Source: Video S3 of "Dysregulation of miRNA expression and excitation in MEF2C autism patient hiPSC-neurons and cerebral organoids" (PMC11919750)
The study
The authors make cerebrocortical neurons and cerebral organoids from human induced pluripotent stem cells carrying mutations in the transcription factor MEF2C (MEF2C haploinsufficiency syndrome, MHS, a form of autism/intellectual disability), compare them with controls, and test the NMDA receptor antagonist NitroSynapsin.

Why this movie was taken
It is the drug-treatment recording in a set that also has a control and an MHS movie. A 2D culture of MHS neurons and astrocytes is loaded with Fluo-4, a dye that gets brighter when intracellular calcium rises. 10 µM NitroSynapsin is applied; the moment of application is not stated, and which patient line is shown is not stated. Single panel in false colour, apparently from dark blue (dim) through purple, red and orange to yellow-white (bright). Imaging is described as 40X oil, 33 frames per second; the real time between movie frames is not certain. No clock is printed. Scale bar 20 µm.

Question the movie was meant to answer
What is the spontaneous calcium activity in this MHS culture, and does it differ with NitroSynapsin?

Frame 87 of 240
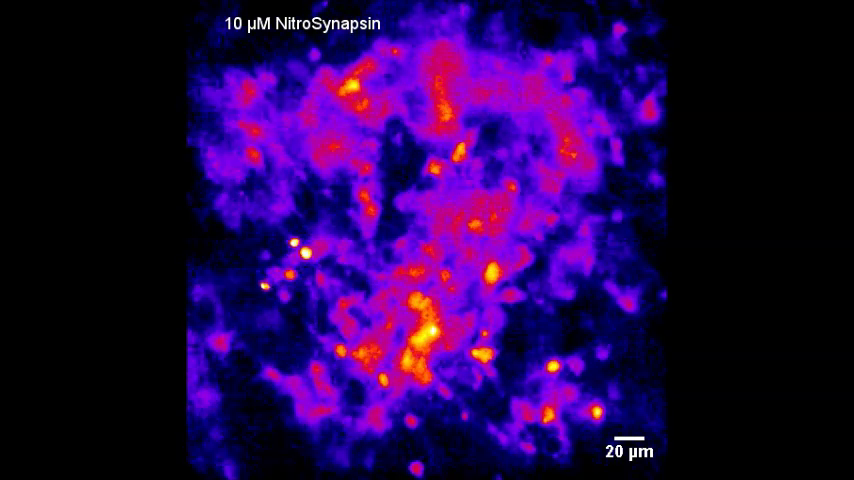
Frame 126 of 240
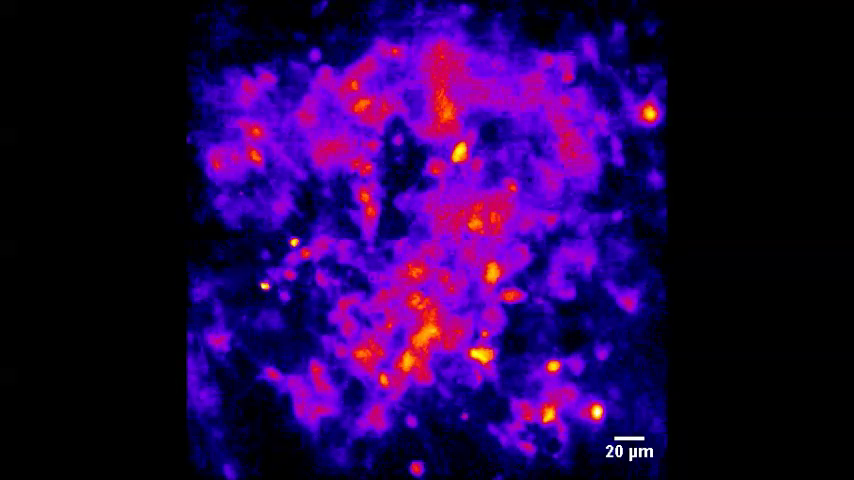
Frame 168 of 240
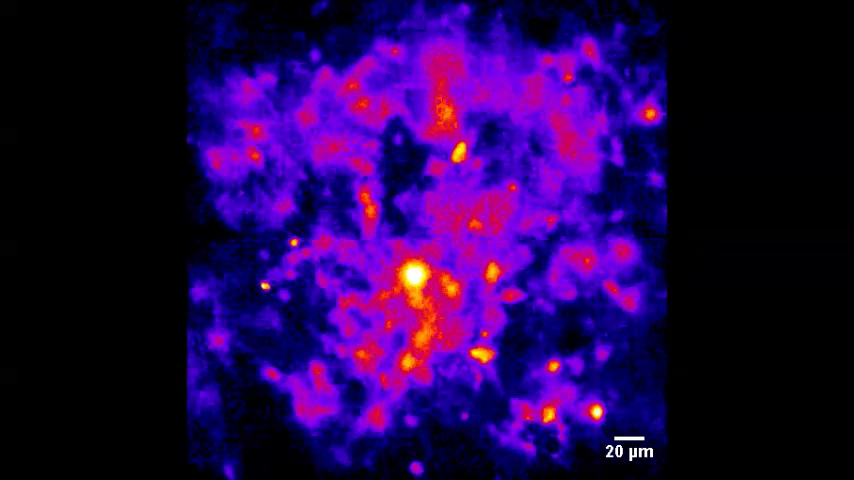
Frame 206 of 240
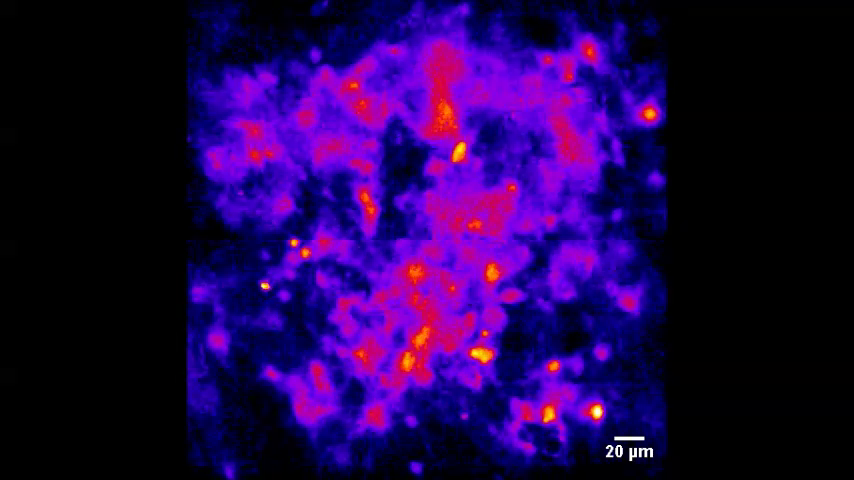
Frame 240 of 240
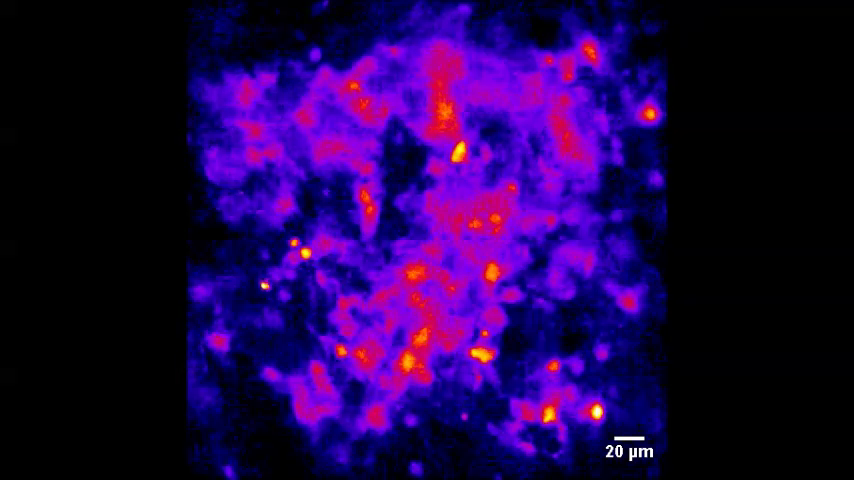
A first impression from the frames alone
A dim sheet between right-edge cells brightens before the adjoining soma, in an ensemble that also took part in the burst. Seen: the kymograph through this edge shows the dim zone below the soma band rising at about frame 137, while the band itself rises only at about 144. The close-up at 144 shows a diffuse halo around the spindle cell, and the curved and round cells are clearer at 151-158. The same cells light together at frame 21. In the burst the dim zone may also lead, but only by one or two frames. Inference: the sheet may be an astrocyte territory or dense neuropil that activates first and recruits the somata. Alternatively, out-of-focus glare from the early spindle cell fills the sheet. The second event is slower and dimmer, so one local ensemble may have two modes of recruitment.

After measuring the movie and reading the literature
A star-shaped calcium patch lights before neighbouring cells
In one event seen after the drug label has gone, a slow star-shaped calcium signal about 90 micrometres across, probably one astrocyte or a few coupled ones, brightens together with a cell body at its centre, and two neighbouring cells follow a few frames later.

Cell identity, recruitment and any drug effect cannot be tested on this file: there is no marker, no blocker and no vehicle movie. What follows is one event in one movie.

Something real happens at the right edge of the clump. From about frame 134 a dim star-shaped area with arms, at least 90 µm wide, brightens around one small cell, the upper half of the 'spindle'. With cell bodies masked out the sheet doubles its signal, about 12 baseline standard deviations, while ground just outside barely changes.

The order is only partly as first described. All 24 tiles of the sheet reach half rise before the curved and round cells, by about three and five frames. Only 4 of 24 precede the soma in their own centre; a western arm does so by about four frames. With a stricter 3-SD onset the lead over the round cell shrinks to one frame, and compression limits precision to one or two frames.

Glare was the serious rival. Close to the spindle soma, a scaled soma trace explains the sheet down to noise. Further south and east it does not. Halos of two other cells fall to 3-7% of peak at 25-30 px; here 33% remains. Glare contributes but does not make the star, unless a deeper cell has a much wider halo.

The burst at frames 14-35 is different. The round, curved and lower spindle cells rise fast and strongly, the upper spindle barely joins, and the star is missing. 'One ensemble, two modes' is better put as two overlapping sets of cells.

The simplest reading is an astrocyte event: a soma with its territory, slow rise, neighbours following. Two other slow patches follow, but the order is not general: in the clump the sheet leads its brightest cell by two frames as part of a sweep, and at upper right it does not lead. Decay is also mixed: south and east sheet fall before the soma, the western arm after it. If frames last about half a second, inferred from Video S2 and Fig. 5B, the spread is about 8 µm/s, in the range of astrocyte waves.

The source paper concentrates on neurons and does not mention this event in what I could read; the pictures of Fig. S8 could not be opened. Slow astrocyte activity and waves in human cultures are known (PMC3342170), so this is a new case of a known kind. Its use is a caution: some calcium activity remaining in this movie may be glial, and slow or whole-field signals should not be scored as neuronal without a marker.

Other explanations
1. Dense neuropil or neuronal processes: about 20%. For: arms, later somata, dye in all cells. Against: slow rise, bounded patch, and no such patch in the burst, when neurons were most active. No marker, so not excluded.

2. Glare from the upper spindle soma as the whole explanation: about 5%.
- For: widefield imaging; one scaled soma trace explains 94% of the west sheet, residual at noise level. Some glare surely contributes there.
- Against: halos of two other cells fall to 0.03 and 0.07 at 25-30 px, against 0.33 here. The scaled soma explains 81% (south) and 80% (east), with residuals of +4.0 and +3.3 at frames 143-149 and -2.0 and -1.6 at 156-166. The shape is directional.
- Caveats: adding the lower spindle raises R2 to 0.92-0.93, but that site lies inside the domain. A deeper, out-of-focus cell could have a wider halo than the two used.

3. One ensemble with two recruitment modes (first reader): about 5% as stated. For: curved and round cells join both events. Against: the leading upper spindle (24 and 71) and the star are weak or missing in the burst.

4. Movement, focus, compression or display: under 5%. No frozen 16-px blocks at frames 131-160 (0-1%) and the change is local. Compression limits timing, not existence.

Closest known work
Nearest: PMC3342170 (opened): human NT2 neuron-astrocyte cultures with Fluo-4. Same: astrocytes have spontaneous slow calcium activity distinct from neurons; evoked astrocyte waves travel at 5.59 µm/s. Differs: NT2 source, waves triggered mechanically, no NMDA blocker. Left as new: one spontaneous, star-shaped event in an MEF2C-mutant hiPSC culture after NitroSynapsin was applied, with two neighbouring cells following.

PMC10278990 (opened): mouse cortex in vivo, calcium starts in distal astrocyte processes and then reaches the soma. Here only the west arm and 4 of 24 tiles show that order.

PMC5640625 (opened): astrocyte waves in rat cultures at about 9-23 µm/s by gap junctions and ATP; mechanical stimulus.

PMC5098163 (opened in part): hiPSC neurons with human astrocytes, synchronised calcium bursts; the passages read concern neurons.

PMC11089000 (listing only): centripetal spread in hippocampal astrocytes.

PMC5684358 (listing only): NitroSynapsin in Mef2c-het mice.

One search for MEF2C haploinsufficiency with astrocyte calcium listed no such study.

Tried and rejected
- Sheet leads everything: rejected; 4 of 24 tiles lead the soma at the centre.
- Sheet leads in the burst: not resolvable. West sheet is about 1 frame early, but south and east are late and the surroundings rise equally.
- Pure glare: tested by regression, angular profile and halo comparison; fits near the soma, fails to the south and east.
- Late sheet response in event 1: correlation with event 2 inside the mask is 0.50, but -0.09 in the wider box with no excess inside the mask, so not accepted.
- Same order in the other slow patches: about 2 frames, as a sweep, in the clump; none at upper right.
- Slow patches only after the banner: not claimed; a large brightening also occurs near frame 66 with the banner on.
- Same event in S1 or S2: no clear equivalent; S2's top candidate brightened with its surroundings in step with the bursts.

